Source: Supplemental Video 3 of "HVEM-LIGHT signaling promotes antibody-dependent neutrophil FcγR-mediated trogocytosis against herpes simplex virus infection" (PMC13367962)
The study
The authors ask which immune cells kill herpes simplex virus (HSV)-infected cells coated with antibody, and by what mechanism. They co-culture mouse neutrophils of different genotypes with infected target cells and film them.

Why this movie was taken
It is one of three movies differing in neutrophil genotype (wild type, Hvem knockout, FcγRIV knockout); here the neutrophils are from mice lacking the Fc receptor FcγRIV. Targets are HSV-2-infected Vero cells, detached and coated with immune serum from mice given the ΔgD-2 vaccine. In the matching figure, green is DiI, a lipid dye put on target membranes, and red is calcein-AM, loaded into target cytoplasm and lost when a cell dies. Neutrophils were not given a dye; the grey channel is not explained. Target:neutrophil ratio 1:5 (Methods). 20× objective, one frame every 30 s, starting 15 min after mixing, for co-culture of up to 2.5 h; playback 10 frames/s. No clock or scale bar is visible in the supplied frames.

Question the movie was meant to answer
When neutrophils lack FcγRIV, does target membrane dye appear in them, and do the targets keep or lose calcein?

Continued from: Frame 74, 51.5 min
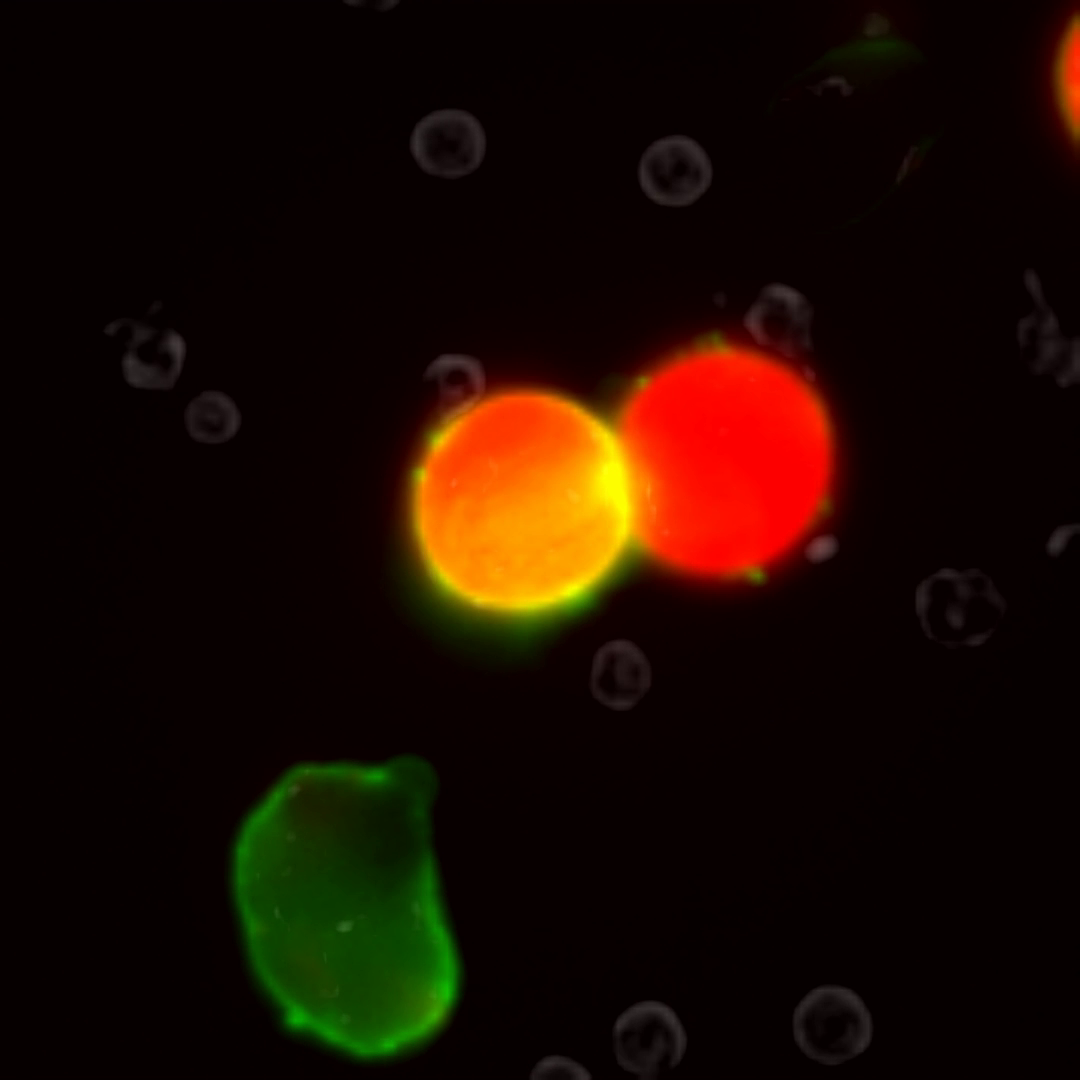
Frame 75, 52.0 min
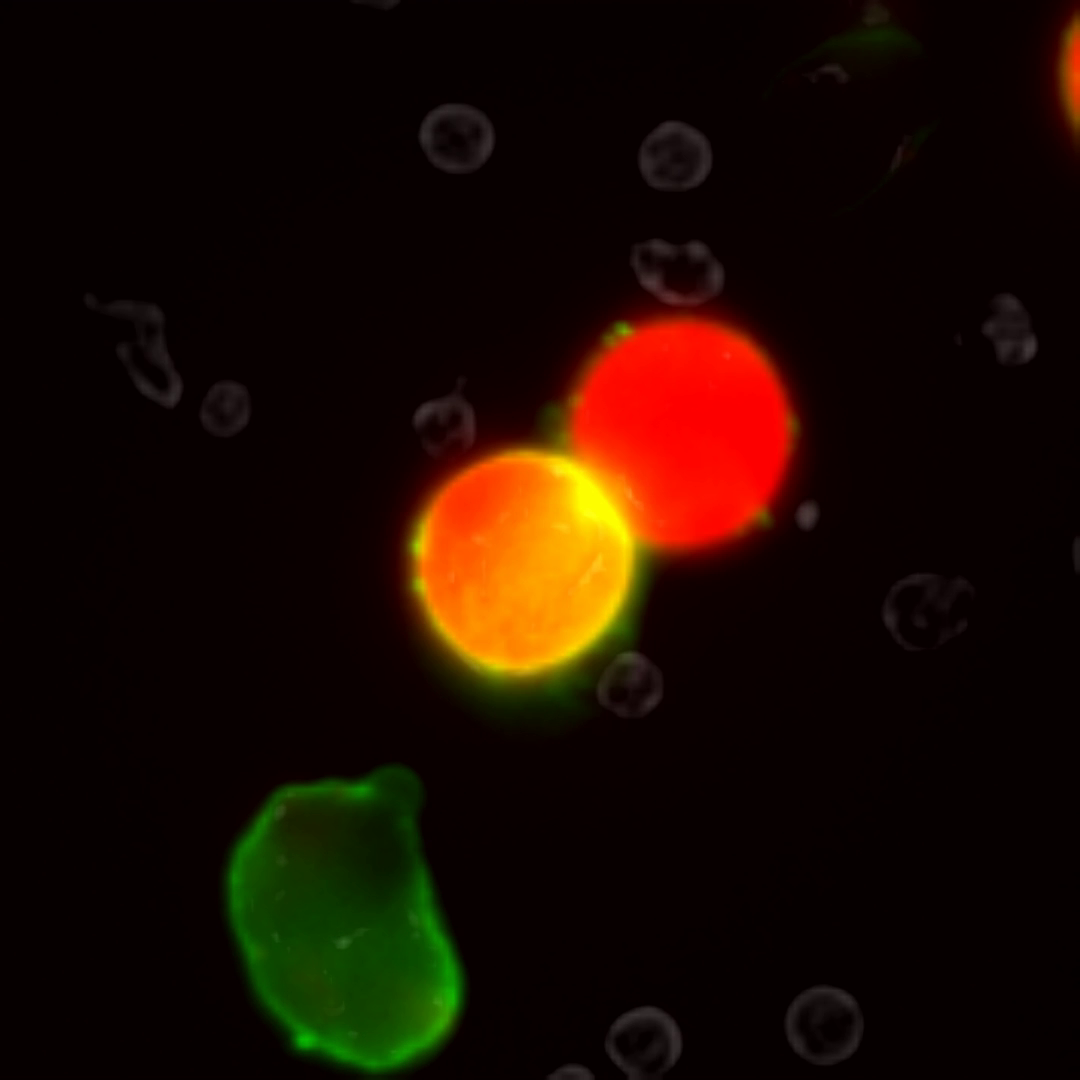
The two FcγRIV-deficient visitors now behave differently as the live pair turns about 30° like a single rigid body, a useful test of grip. The DiI spots on both rims turn with the cells, so the target surfaces themselves rotate. The neutrophil at the DiI-poor target swings round nearly as far, which suggests a tether, perhaps through integrins or FcγRIII. Its own crawling or shared flow could also carry it, and a narrow gap is visible.

The neutrophil on the DiI-rich target does not turn with that surface. It follows only partway, and a gap opens as a thin process extends from its far side. That weakens my earlier suggestion that this cell was adhering. What turned the pair is unclear: free neutrophils shift little, so uniform flow is unlikely, but local currents or neutrophil traction remain possible.

The round cell below is closer mainly because the target moved toward it. Both targets keep calcein, and no visitor shows clear DiI.

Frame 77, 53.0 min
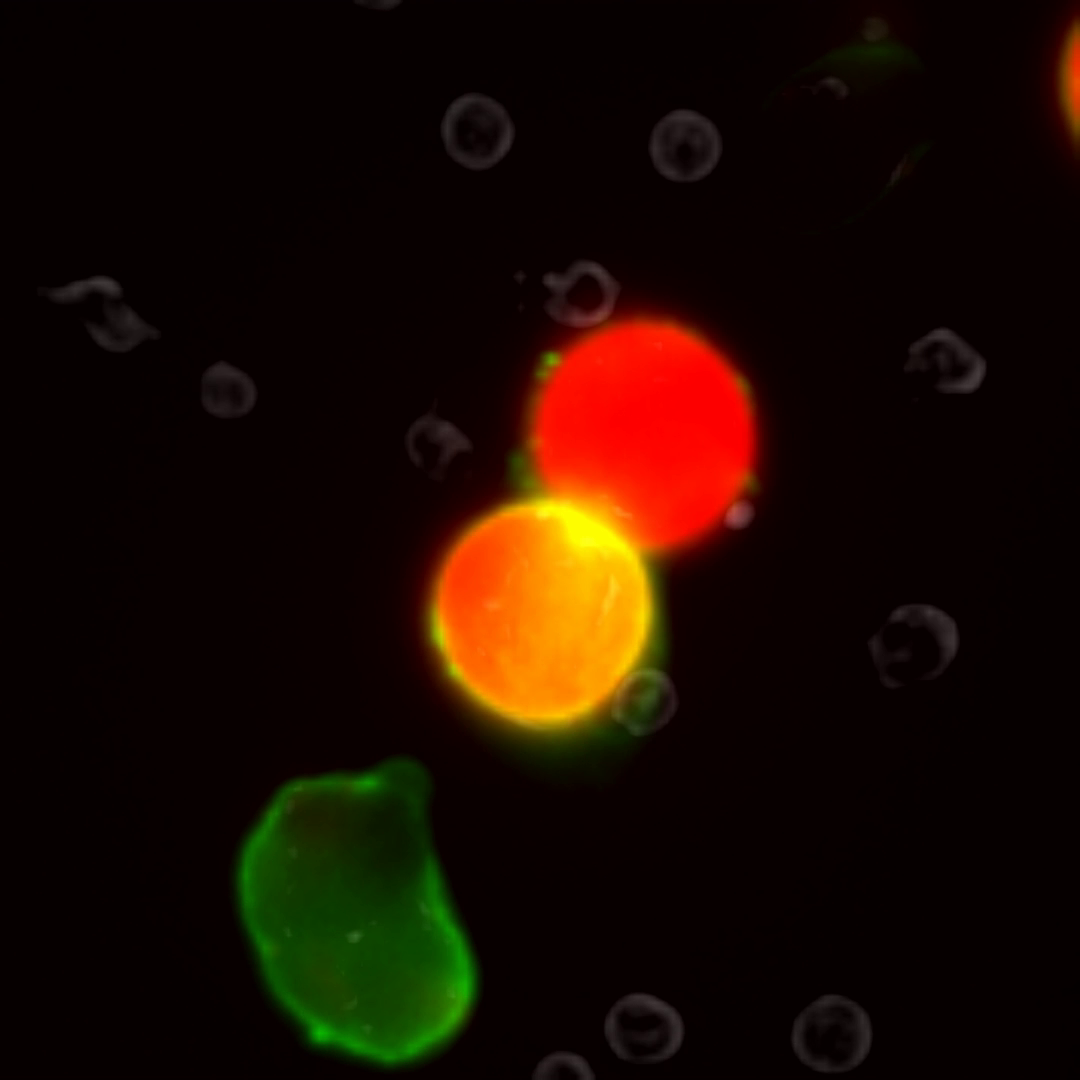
The pair turns about another 20°, faster in the second half-minute, and the neutrophil on the DiI-poor target moves through nearly the same angle while closing the gap to its rim. Matching both turns strengthens the case for a tether despite missing FcγRIV. It goes from an elongated, two-lobed shape to a rounder one as it moves, so it may be pulling the target as it crawls, or both may ride the same local current.

The neutrophil on the DiI-rich target again fails to follow. It briefly extends a foot toward it, but the target moves away and the gap widens, so any grip was weak.

The round cell now overlaps the DiI-rich target's rim, mostly because the target moves onto it, and a DiI patch appears inside its outline for the first time. Membrane uptake is possible, but the target's out-of-focus glow seen through the cell could look the same; the patch persisting after separation would favour uptake. Both targets keep their calcein, so neither has lysed.

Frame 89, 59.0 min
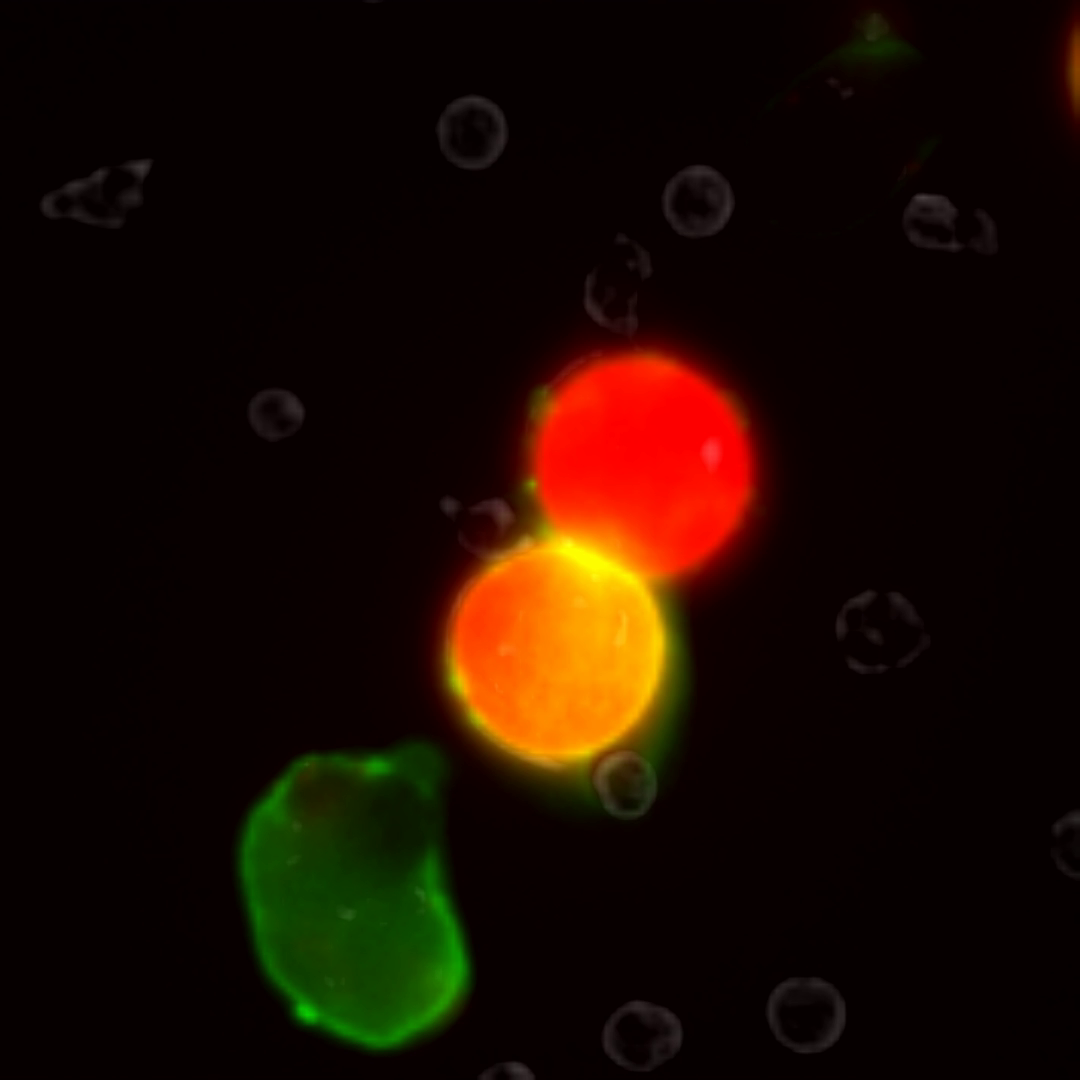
One FcγRIV-deficient neutrophil now wedges into the cleft between the two live targets, so I spoke too soon about it losing the DiI-rich target. As the pair's turning slows after 54 min, this neutrophil crawls in, points a narrow front at the cleft by 56 min, and lengthens against the DiI-rich rim by 58 min. A DiI patch on the neighbouring target's rim dims near it, but other rim spots blur too and the neutrophil shows no clear DiI, so a focus change explains this better than biting.

The neutrophil above the DiI-poor target moves across its top from 54 to 57 min while that target scarcely turns, then stands apart. That weakens my tether idea and suggests loose, reversible crawling.

The round cell's DiI patch fades while it still overlaps the target and is not distinct as it slides outward, favouring glow over uptake. Both targets keep calcein, so these contacts have not yet lysed either.

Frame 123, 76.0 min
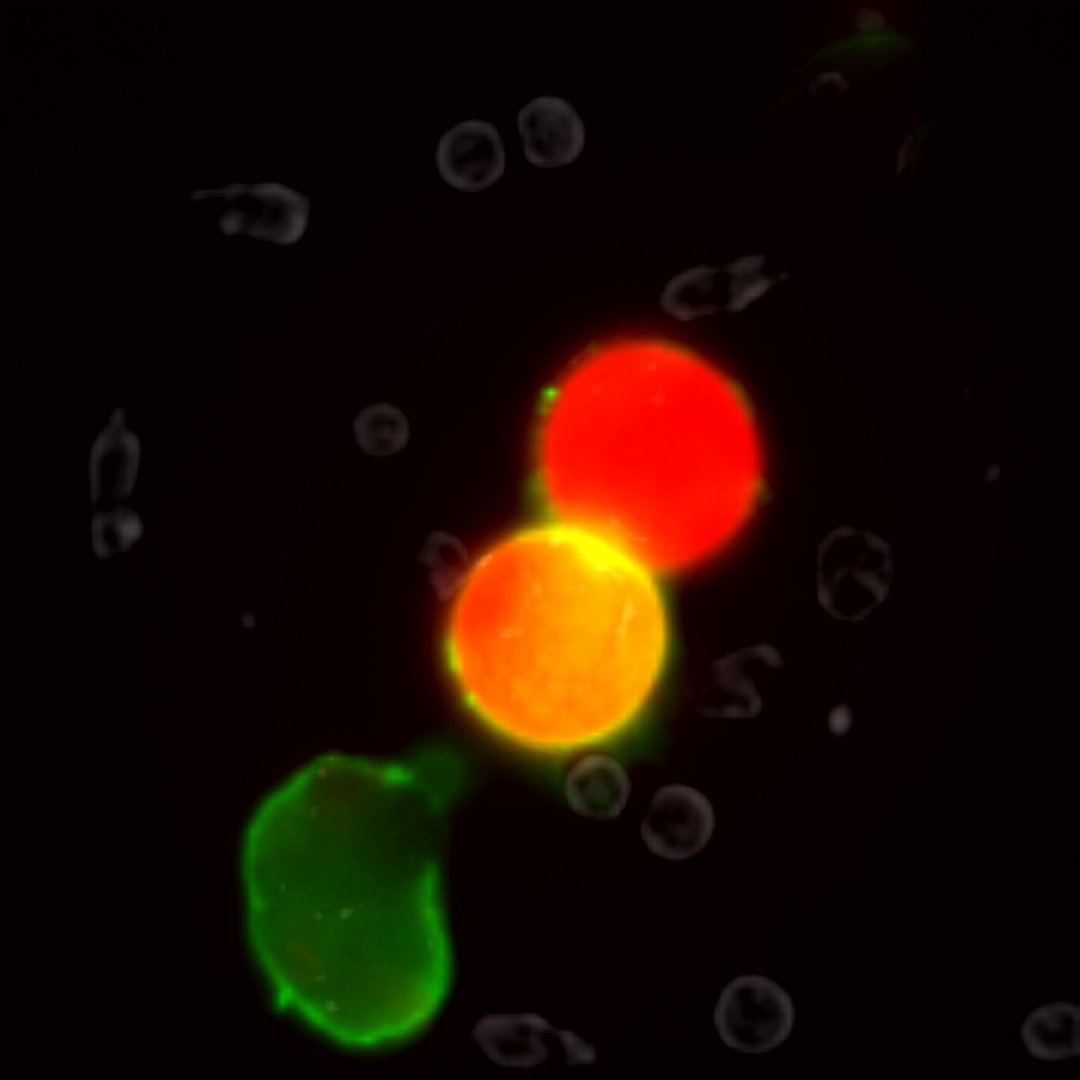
A single FcγRIV-deficient neutrophil now keeps working at the DiI-rich target for about 17 min, the longest encounter so far, yet the target survives. It leaves the cleft after 64.5 min and slides along the target's outer shoulder, flattening along it at 67.5 min, forming two lobes at 70.5 min and overlapping the rim at 73 min. By 76 min it is narrower and mostly outside the rim. This looks like crawling over the surface with repeated probing, so some adhesion probably remains, perhaps through integrins or FcγRIII, without becoming a fixed, spread contact.

It is not alone in probing. The neutrophil above the DiI-poor target repeatedly lowers a narrow foot to its rim between about 64 and 72 min, withdrawing each time. A neutrophil arriving at the side of the pair opposite the cleft visitor pushes a narrow process onto the DiI-rich target beside the cleft at 72.5 min, pulls back, and touches that target again at 75 to 75.5 min. Feet are offered often, but none spreads into a lasting synapse.

No visitor shows clear DiI, the target's rim spots persist, and both targets keep calcein. Survival here can no longer be blamed simply on lack of encounters, though undetectably small bites remain possible.

The pair barely turns despite this crawling, which weakens neutrophil traction as the earlier cause. The round cell separates from the rim but stays within the target's DiI glow, so its faint tint cannot establish uptake.

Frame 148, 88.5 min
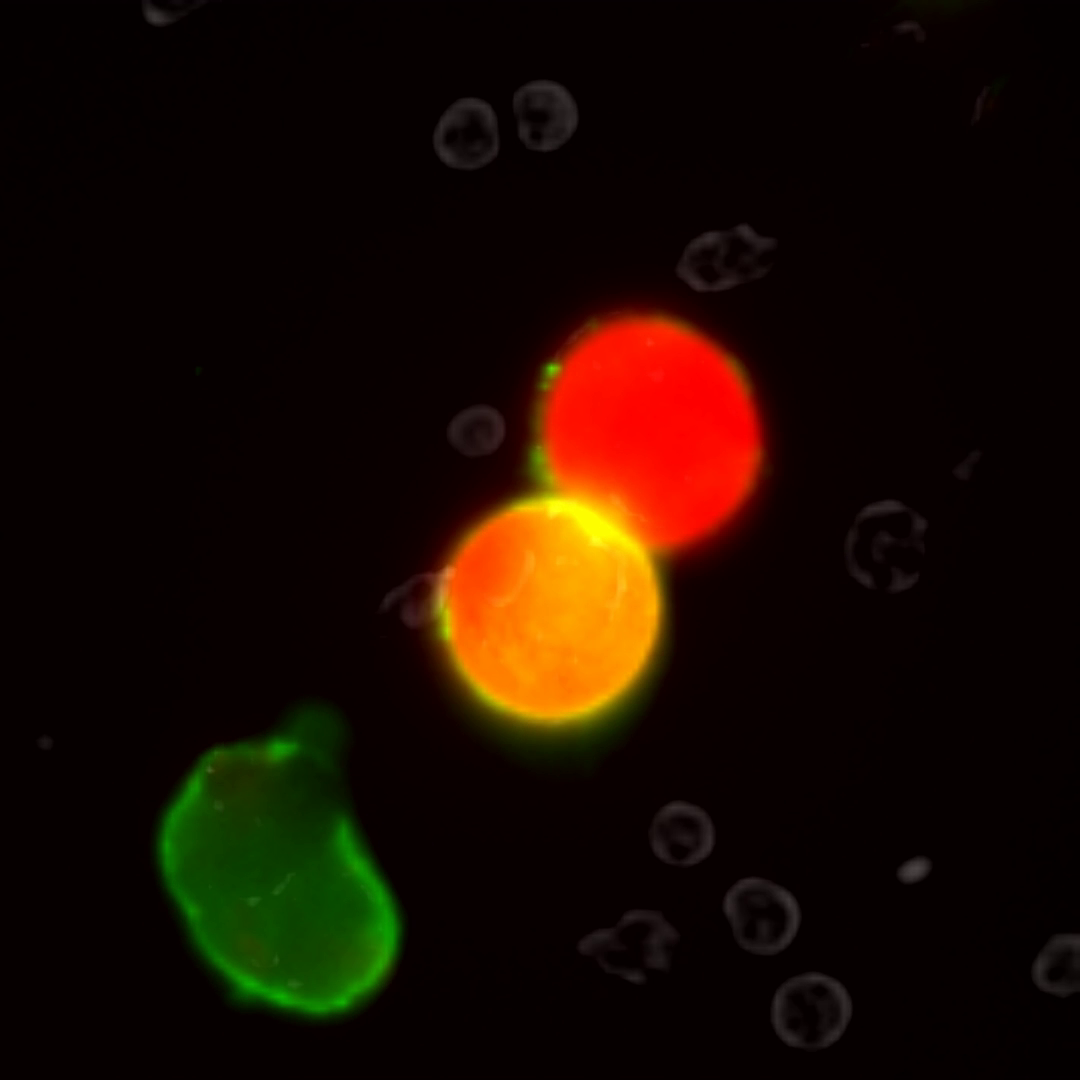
The FcγRIV-deficient neutrophils still crawl well, but the sustained encounter with the DiI-rich target remains unproductive. The neutrophil on its shoulder has stayed about 12 min more, alternately flattening along the rim, rounding, and from 86.5 min overlapping it, with a tail pointing outward by 88.5 min. Such persistence suggests residual adhesion, probably through integrins or FcγRIII. The DiI spots beside this contact now sit slightly higher on the rim, but they have ridden round with the target, which has turned about 10° since the pair stopped its fast spin; neither traction on the membrane nor biting is needed to explain their place. No DiI is clearly inside the neutrophil.

Two other neutrophils pass along the underside of the same target without being held. The one that probed the opposite side skims beneath it at 77 to 79 min and is clear by 80 min. A second comes in from the long-term visitor's side, lies against the lower rim at 83 to 85 min, then leaves, covering about seven of its own diameters between 80 and 88 min. Close passage therefore need not trigger capture, and both depart without visible DiI.

The round cell, now well clear, has lost its tint, which settles it as target glow rather than uptake. Both live targets retain calcein, so neither has lysed.

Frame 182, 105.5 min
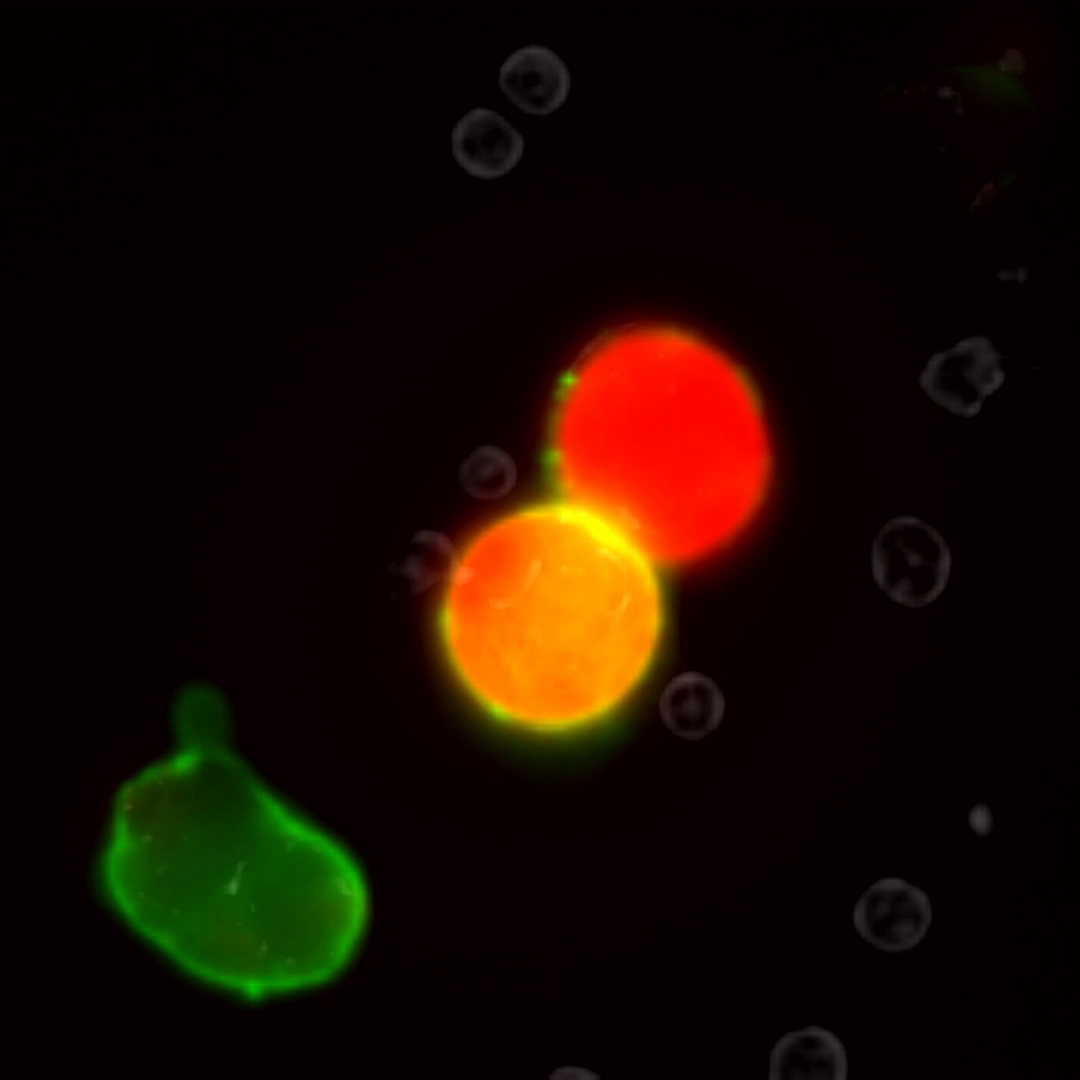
The FcγRIV-deficient neutrophil still fails to turn a long encounter into visible damage, about 45 minutes after it entered the cleft. It crawls up the DiI-rich target's shoulder by 94 min, rounds slightly off the rim around 97 min, then returns. By 105.5 min it pushes a narrow foot over the edge with a ragged tail behind. This detach-and-return pattern suggests weak, renewable adhesion rather than a stable cytotoxic synapse.

The DiI spots it had been touching stay behind on the target's rim for some minutes after it moves up, and it carries no clear DiI, so neither gathering nor removal of target membrane is evident. Both live targets keep calcein.

The neutrophil above the DiI-poor target, which has lingered within about a diameter of it for most of the time since 47 min, keeps reshaping, then apparently crawls away after 102.5 min. The calcein-poor target's stalked membrane bleb becomes clearer as that target turns, with no neutrophil against it, so membrane deformation there need not reflect attack.

